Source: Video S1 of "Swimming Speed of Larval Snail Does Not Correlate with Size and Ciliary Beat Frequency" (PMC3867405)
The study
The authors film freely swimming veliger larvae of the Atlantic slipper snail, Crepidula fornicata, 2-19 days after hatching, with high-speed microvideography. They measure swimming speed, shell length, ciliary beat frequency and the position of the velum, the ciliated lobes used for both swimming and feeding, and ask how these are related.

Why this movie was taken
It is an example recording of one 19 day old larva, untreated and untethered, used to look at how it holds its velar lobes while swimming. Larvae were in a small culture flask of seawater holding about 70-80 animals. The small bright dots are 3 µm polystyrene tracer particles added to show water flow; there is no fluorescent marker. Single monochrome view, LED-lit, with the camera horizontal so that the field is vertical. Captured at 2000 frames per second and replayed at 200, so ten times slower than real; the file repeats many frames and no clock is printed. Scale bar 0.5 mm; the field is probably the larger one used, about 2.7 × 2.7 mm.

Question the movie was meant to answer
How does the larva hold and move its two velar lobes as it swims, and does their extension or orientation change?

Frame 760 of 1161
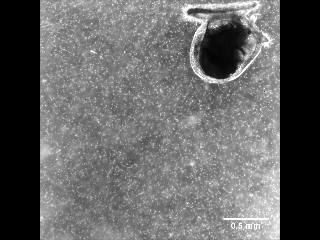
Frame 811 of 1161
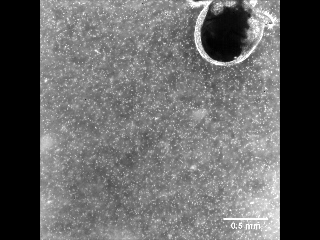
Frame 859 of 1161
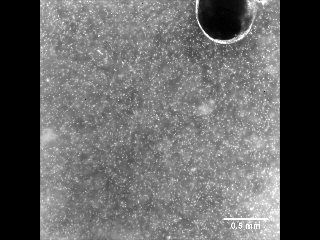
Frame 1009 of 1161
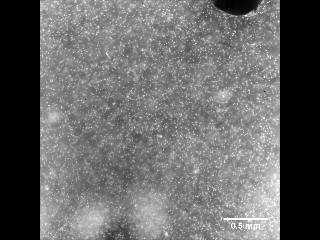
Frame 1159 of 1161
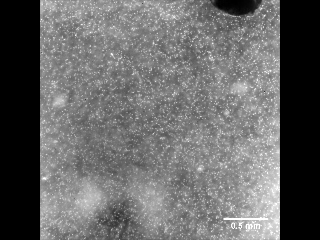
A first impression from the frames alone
The larva's climb and downwash stop together, yet its dense shell does not sink. Frames: the ascent fades after about 880. The notes measure tracers beside the shell slowing to about a tenth of their speed between 880 and 945. The shell then changes height by only a few hundredths of a mm to the end. A different lobe angle or a return to hovering should still leave a downward stream, as in frames 1-229. Inference: the velar cilia stopped or slowed greatly, or the velum was drawn in, while the water surface or a wall held the animal up. Velar ciliary arrest is known in gastropod veligers. The trigger and support are out of view.

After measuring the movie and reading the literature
Climbing snail larva goes quiet, probably at a surface
In one movie of one slipper-snail larva, the animal speeds up as it leaves the top of the picture, then stays put while the water below it goes almost still; an overhead surface probably stopped it, but whether its swimming hairs kept beating cannot be told.

One 19-day-old slipper-snail larva hovers, climbs out of the top of the picture, and leaves only its shell tip in view. The first reader saw the water beside it go quiet and inferred that the cilia had stopped while something held the animal up. This is one stop in one larva in one movie.

What cannot be settled comes first. Velum, beat frequency and any surface are out of view at the end. Stopped cilia (zero flow) predict the late vertical flow to 0.074 mm/s, and beating under a surface to 0.06-0.11. So late flow cannot say which happened.

The quieting is real. Downward flow left of the shell falls from 2.1 mm/s while hovering to 0.06 by frame 949, and the shell then stays within 0.041 mm for 0.46 s. The shell edge stays sharp and the file cadence is even. Some sideways flow remains and decays.

The claimed timing is wrong in one way that matters. Between frames 759 and 845 flow far to the left halves while the climb rises from 1.5 to 2.5 mm/s. Failing cilia should slow a climb. A steady swimmer nearing an overhead surface should speed up as its downwash is cancelled. A simple point-force model fitted before frame 800 puts a stress-free surface about 0.7 mm above the picture and predicts the quiet end; without a surface it predicts 1.3-2.1 mm/s.

The model has clear weaknesses. Fitted to frames before 600-740 it often fails, its height running to a limit and its late flow taking the wrong sign. A rigid surface fits the approach slightly better but then needs thrust to fall at the end. It ignores inertia and overstates absolute drift. The decaying sideways flow and apparent loss of spin fit stopped cilia, and the loss of spin also fits a pinned velum.

My judgement: an overhead surface about 75%; larva still beating beneath it about 50%; arrest, slowing or withdrawal after arrival about 30%. The shell's failure to sink needs only support or continued thrust.

All four figures and Table S1 were opened; Fig 4 ends at 1.60 s, before the stop, and the text does not discuss it. The nearest opened paper shows ciliates trapped at an air-water surface, nearly halted while still beating; veliger ciliary arrest is also known. What might be new is small: one dense-shelled larva accelerating while its downwash fades, then stopping. A taller field showing surface and velum would decide it.

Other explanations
1. Ciliary arrest, strong slowing, or velum withdrawal after reaching a surface or wall (the reader's idea): about 30%. For: zero thrust predicts the late vertical flow as well as the surface model (0.074 v 0.06-0.11); residual sideways flow decays over frames 920-1120; shell appearance changes little over ~92 file frames at 1064 (0.97 v 0.82-0.94 before frame 700), though only a small cap is visible. If the surface is no-slip, thrust must have fallen. Against: flow starts to fade while the climb is still accelerating, so arrest does not explain the beginning.
2. Arrest without support: under 2%. An unsupported shell should sink at mm/s (inference from fitted thrust); it stayed within 0.041 mm in 0.46 s.
3. Ordinary open-water hovering: about 5%. The no-surface model predicts 1.3-2.1 mm/s where 0.02-0.11 is seen.
4. Larva moved out of the tracer plane: about 8%. Shell edge stays sharp, but depth is not measured. Warning: an out-of-focus second larva stays at the bottom edge with lobes spread and gives little downward flow in the filmed plane.
5. Playback artefact: under 3%. Even cadence, but late frames are not independently timed because Fig 4 ends at 1.60 s.

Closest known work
Nearest opened: PMC3794946, Tetrahymena and Volvox trapped at the air-water surface. Same: swimmers slow greatly at the surface; Tetrahymena cilia keep beating; stress-free and no-slip surfaces differ. Differs: small ciliates, strong mixing seen around them, no accelerating approach, no dense shell. Left as new: at most one dense-shelled veliger that accelerates while its downwash fades, then stops; the surface is inferred.
PMC7017327 (passages opened): review; ciliary arrests in mollusc veligers including C. fornicata entries, FMRFamide lowers beat frequency. Supports the rival; no surface or flow.
PMC4117565 (passages opened): Crepipatella veligers expose less velum and slow at low salinity; no surface.
PMC5215566 (abstract only): point-force flow models for flagellates.

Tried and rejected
Splice or playback change: none found. Brightness or focus loss: mean grey 134-138 after frame 855, edge sharp. Stronger shell wake without a surface: fits worse, predicts strong late flow. My own claim that late flow favours beating over arrest: dropped, since zero flow predicts it as well. Fits to frames before 600-740: did not reliably predict the end. Short-lag PIV missed the slow late circulation; longer lags found it. Frames 175-215 left out of fits because the shell-bottom track jumped. No direct match for veligers at surfaces found in searches.

